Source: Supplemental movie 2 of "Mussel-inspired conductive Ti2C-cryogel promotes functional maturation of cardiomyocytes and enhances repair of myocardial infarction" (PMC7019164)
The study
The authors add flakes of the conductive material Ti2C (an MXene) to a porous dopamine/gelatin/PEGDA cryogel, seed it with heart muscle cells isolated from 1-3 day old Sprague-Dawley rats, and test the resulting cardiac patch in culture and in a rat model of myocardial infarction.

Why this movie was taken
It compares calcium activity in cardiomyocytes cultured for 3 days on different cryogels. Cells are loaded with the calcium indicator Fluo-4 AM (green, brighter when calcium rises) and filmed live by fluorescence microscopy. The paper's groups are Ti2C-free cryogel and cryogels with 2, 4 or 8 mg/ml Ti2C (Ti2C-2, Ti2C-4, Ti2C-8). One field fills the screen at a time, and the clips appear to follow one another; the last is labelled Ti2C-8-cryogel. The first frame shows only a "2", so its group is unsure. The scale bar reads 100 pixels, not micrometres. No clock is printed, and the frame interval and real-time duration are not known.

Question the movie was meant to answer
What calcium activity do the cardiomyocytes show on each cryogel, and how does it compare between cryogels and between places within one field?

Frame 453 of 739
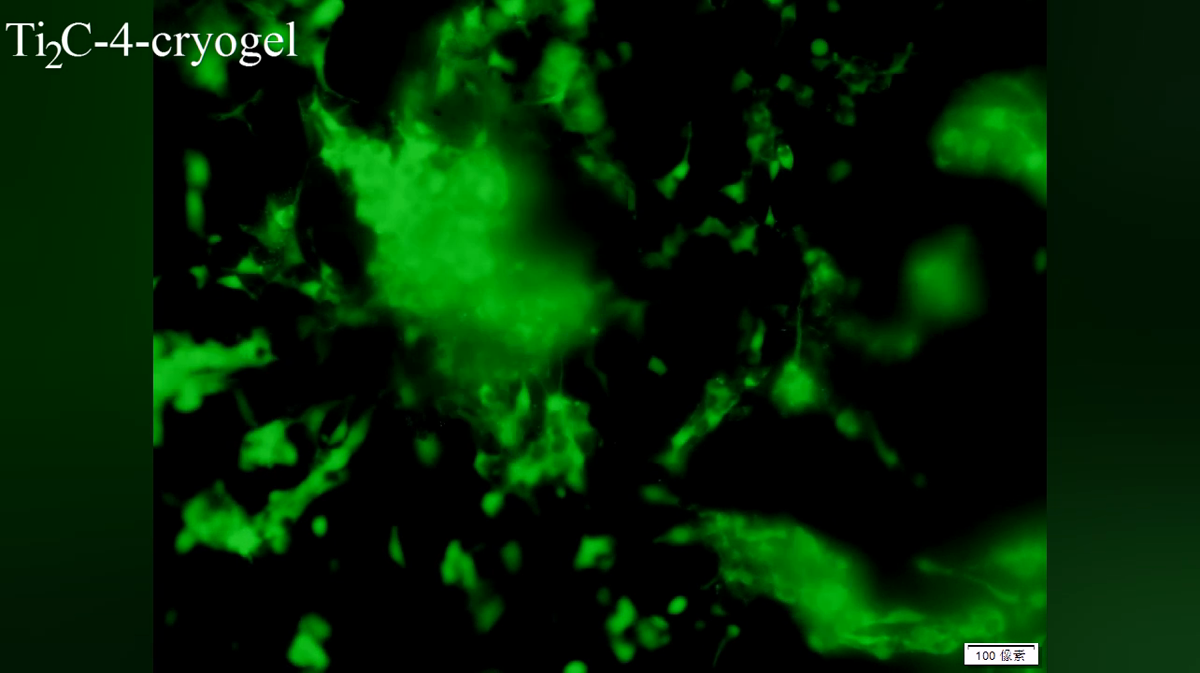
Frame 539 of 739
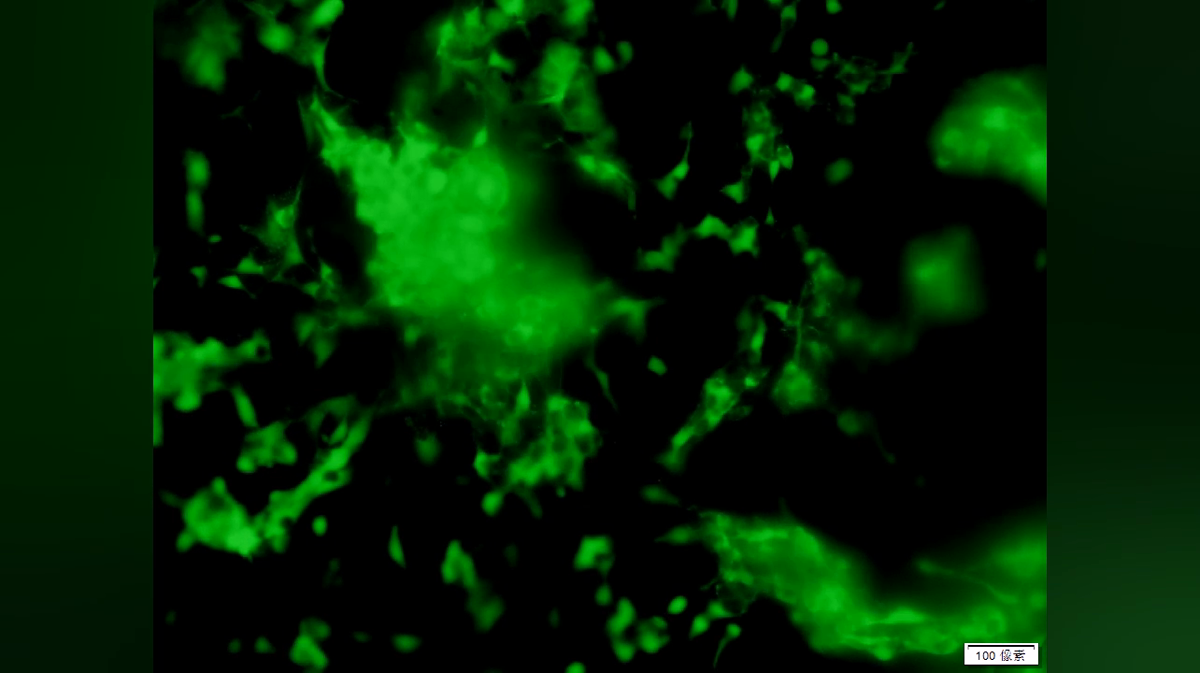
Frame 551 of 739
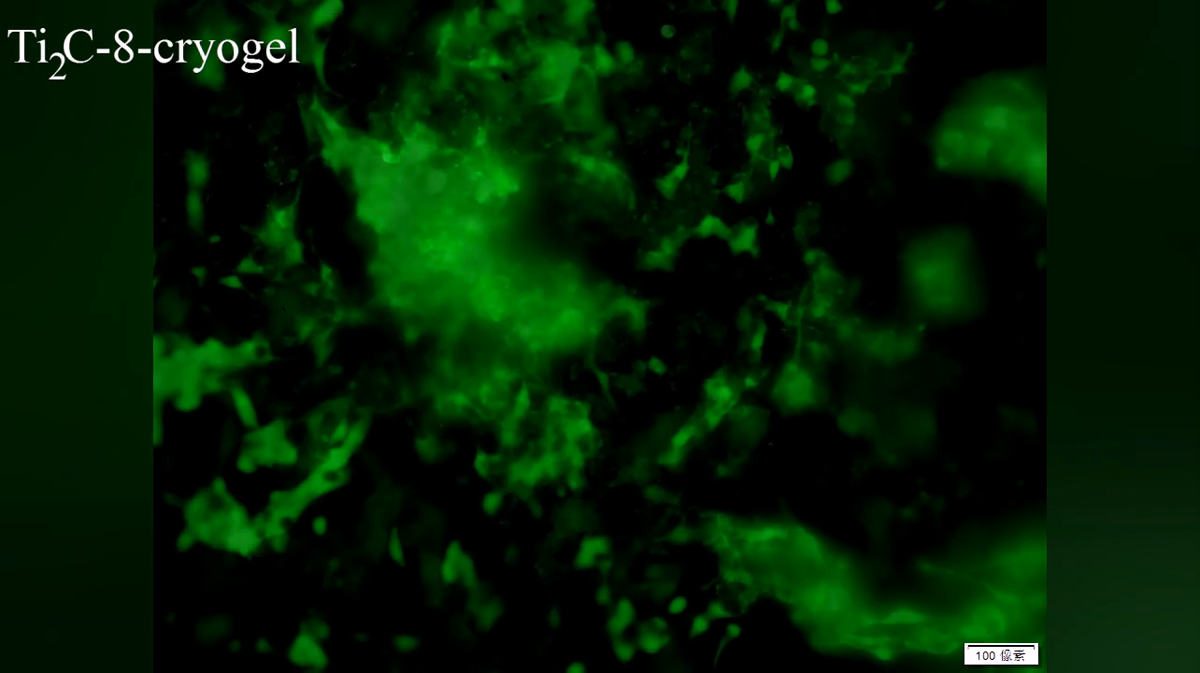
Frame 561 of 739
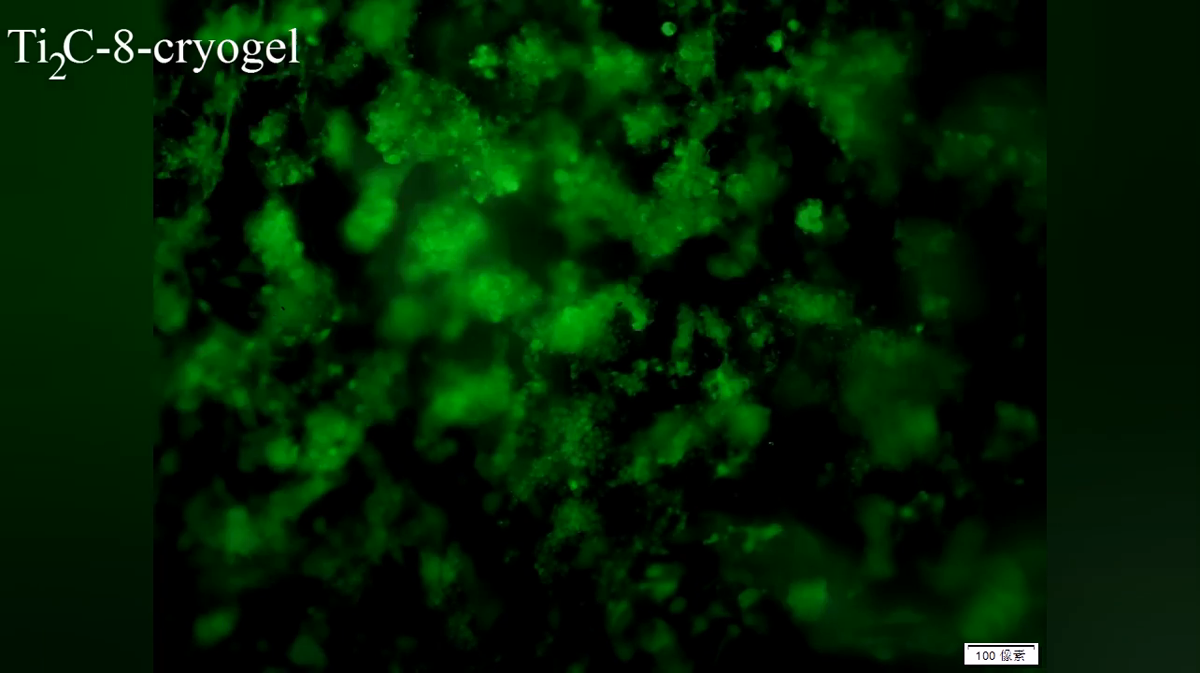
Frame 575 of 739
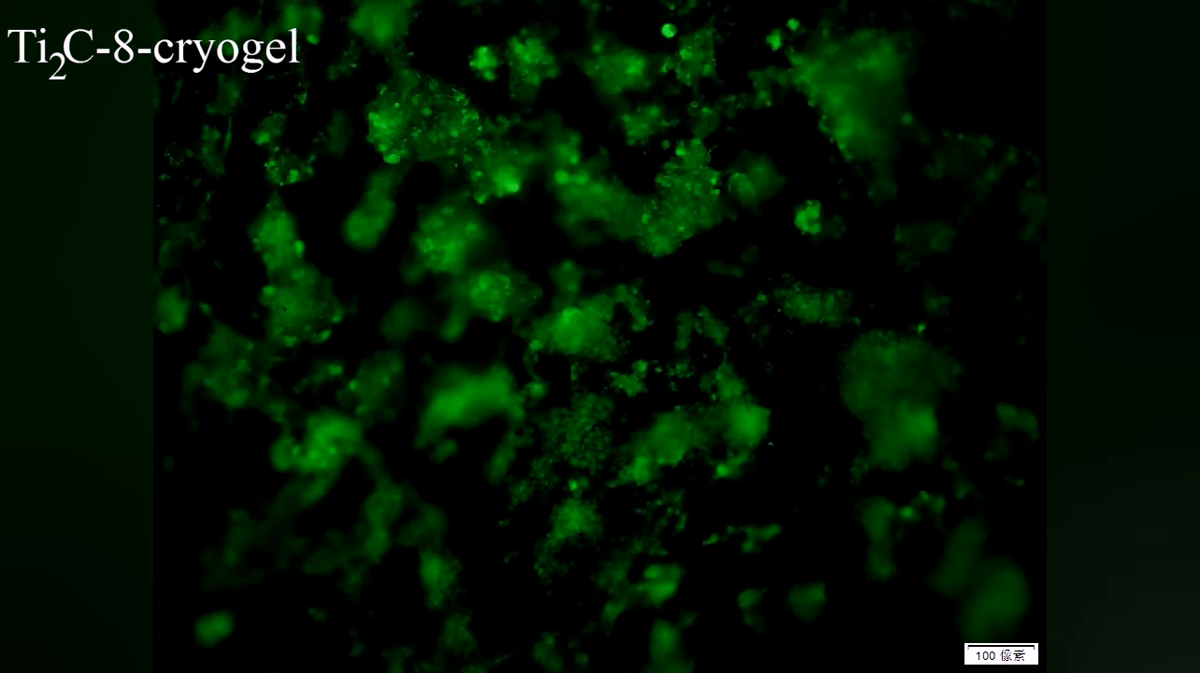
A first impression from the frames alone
One leading tissue mass repeatedly fires before distant clumps separated from it by dark gaps. Seen: at 397, 485, 499 and 543 the central mass and extension are already high while the rounded clump and left edge are near rest. These follow within about two frames in the first three beats and about four at 543. No beat shows the reverse order. Known: a dominant pacemaker can drive coupled heart muscle, and gap junctions need cell contact. Inference: the route could be hidden cell bridges, scaffold-assisted electrical coupling, mechanical pulling through the gel, or separate pacemakers that entrain each other.

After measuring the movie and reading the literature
One heart-cell clump leads and separated clumps follow
In one field on one conductive gel, a large clump of rat heart cells brightens first and clumps apart from it follow within about one displayed frame, with no reversed beat; what carries the signal between them is untested.

What links the clumps cannot be tested in this movie: it holds one Ti2C-4 field, with no pacing, blockers, voltage or depth. What can be tested is the order, and that holds. In 11 beats the central mass is never behind. It is visibly ahead of at least one outer region on the rise in 8 of 11, and of the rounded clump in 5 of 11; the other beats are ties at this frame rate. The fall gives a second test: in 8 of 8 beats the rounded clump, left edge, bottom band and extension all fall after the mass. Across the field, 75 of 80 beat-linked blocks outside the mass lag it and none leads by a tenth of a frame.

The mass dims from 397 to 399 while the clumps brighten strongly, so one shared signal distorted by display or blending cannot produce it. Nor can sideways motion of the mass.

The first reader's lag needs narrowing. It is at most one distinct frame and averages about a third of one for the rounded clump. The four-frame lag at 543 probably comes from a duplicated frame in the cross-fade. The left edge also has slower transients, which adds to its late fall.

The likeliest mechanism is a wave from a dominant region through weak cell links. Black clipping would hide thin cells, and dye-loaded cells that scarcely flash lie in the gap. Fibroblasts are known to carry activation between beating rat strands and to delay it between spheroids. Several results count against certainty: no continuous bridge is visible, day-3 connexin images show mostly sparse cells, and one clump beside the chain fires late, erratically and sometimes extra.

Gel-carried current is less likely: Ti2C-4 conducts about .04 S/m, well below salt medium. The Ti2C-8 field shows no lag in 8 of 9 regions, but has fuller cell cover and a stiffer gel. Mechanical pulling and entrained pacemakers stay open.

The paper's Fig. 6A plots the mass and bottom band of this field as synchronous, without naming a leader or delay. The finding is a real, fairly ordinary activation order in one field, with its route unknown.

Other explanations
Shares of the remaining 35%.

1. Mechanical pulling through the gel, 13%. For: compressed spheroid pairs beat together mechanically. Against: that synchrony was unstable, whereas here the rounded clump follows every beat seen; mass movement at the lead frame is <=.45 px, though movement out of plane is not measured.

2. Mutually entrained separate pacemakers, 10%. For: c780 fires extra and follows loosely. Against: 0 of 11 beats show a change of leader; too few to exclude a rare one.

3. Current through the Ti2C gel, 7%. For: conductivity rises with Ti2C (Fig. 2B) and Ti2C-8 shows no lag. Against: Fig. 2B reads about .04 S/m for Ti2C-4, below salt medium at roughly 1.5 S/m (established knowledge), so the gel is a poor shortcut; Ti2C-8 also has fuller cell cover and a stiffer gel (Fig. 2F).

4. Different calcium kinetics alone, 4%. For: left edge transient is longer. Against: clump has nearly the mass's width and falls later in 8 of 8.

5. Display or playback artefact for the whole lead, 1%. Against: opposite-sign changes at 397-399. Playback probably does explain the four-frame lag at 543.

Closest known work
Nearest: PMC5929561 (opened, passages). Muscle spheroids separated by a fibroblast spheroid: activation crosses in 26 of 35, with 102 vs 6 ms delay. Same: beating masses apart, one follows late. Differs: scaffold-free, voltage, paced, known bridge.

PMC10538996 (opened, passages): review; fibroblast inserts carry activation up to 300 um between neonatal rat strands. Differs: patterned, no conductive gel.

PMC3123623 (opened, passages): two fibroblasts between heart cells raise delay to 11 ms. Differs: single cells on agarose.

PMC8313529 (opened, passages): compressed spheroid pairs beat together mechanically. Differs: no conductive gel.

PMC6795503 (opened, passages): review; isolated clusters beat together on polyaniline mesh, polypyrrole-chitosan couples isolated muscle populations. Same: conductive material, separated clusters. Differs: no leader or delay in the passages read.

PMC8178324: abstract only.

Left as new: only the order and sub-frame lag of clumps in this one published Ti2C-4 field.

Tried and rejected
- Blending, gamma, saturation and readout order: rejected.
- In-plane motion of the mass as the lead: rejected, <=.45 px.
- Chance match of rhythms: rejected, 0 of 59 shifts reach the observed value.
- A steady lag of a full frame, as I first wrote: withdrawn; the clump's rise ties with the mass in 5 of 8 beats and its average lag is about .35 frame.
- Four-frame lag at 543: probably a duplicate, not proven.
- An earlier region elsewhere in the field: none of 80 blocks leads by .1 frame; outside the field not testable.
- A conduction speed: not given, as clock and pixel size are insecure.

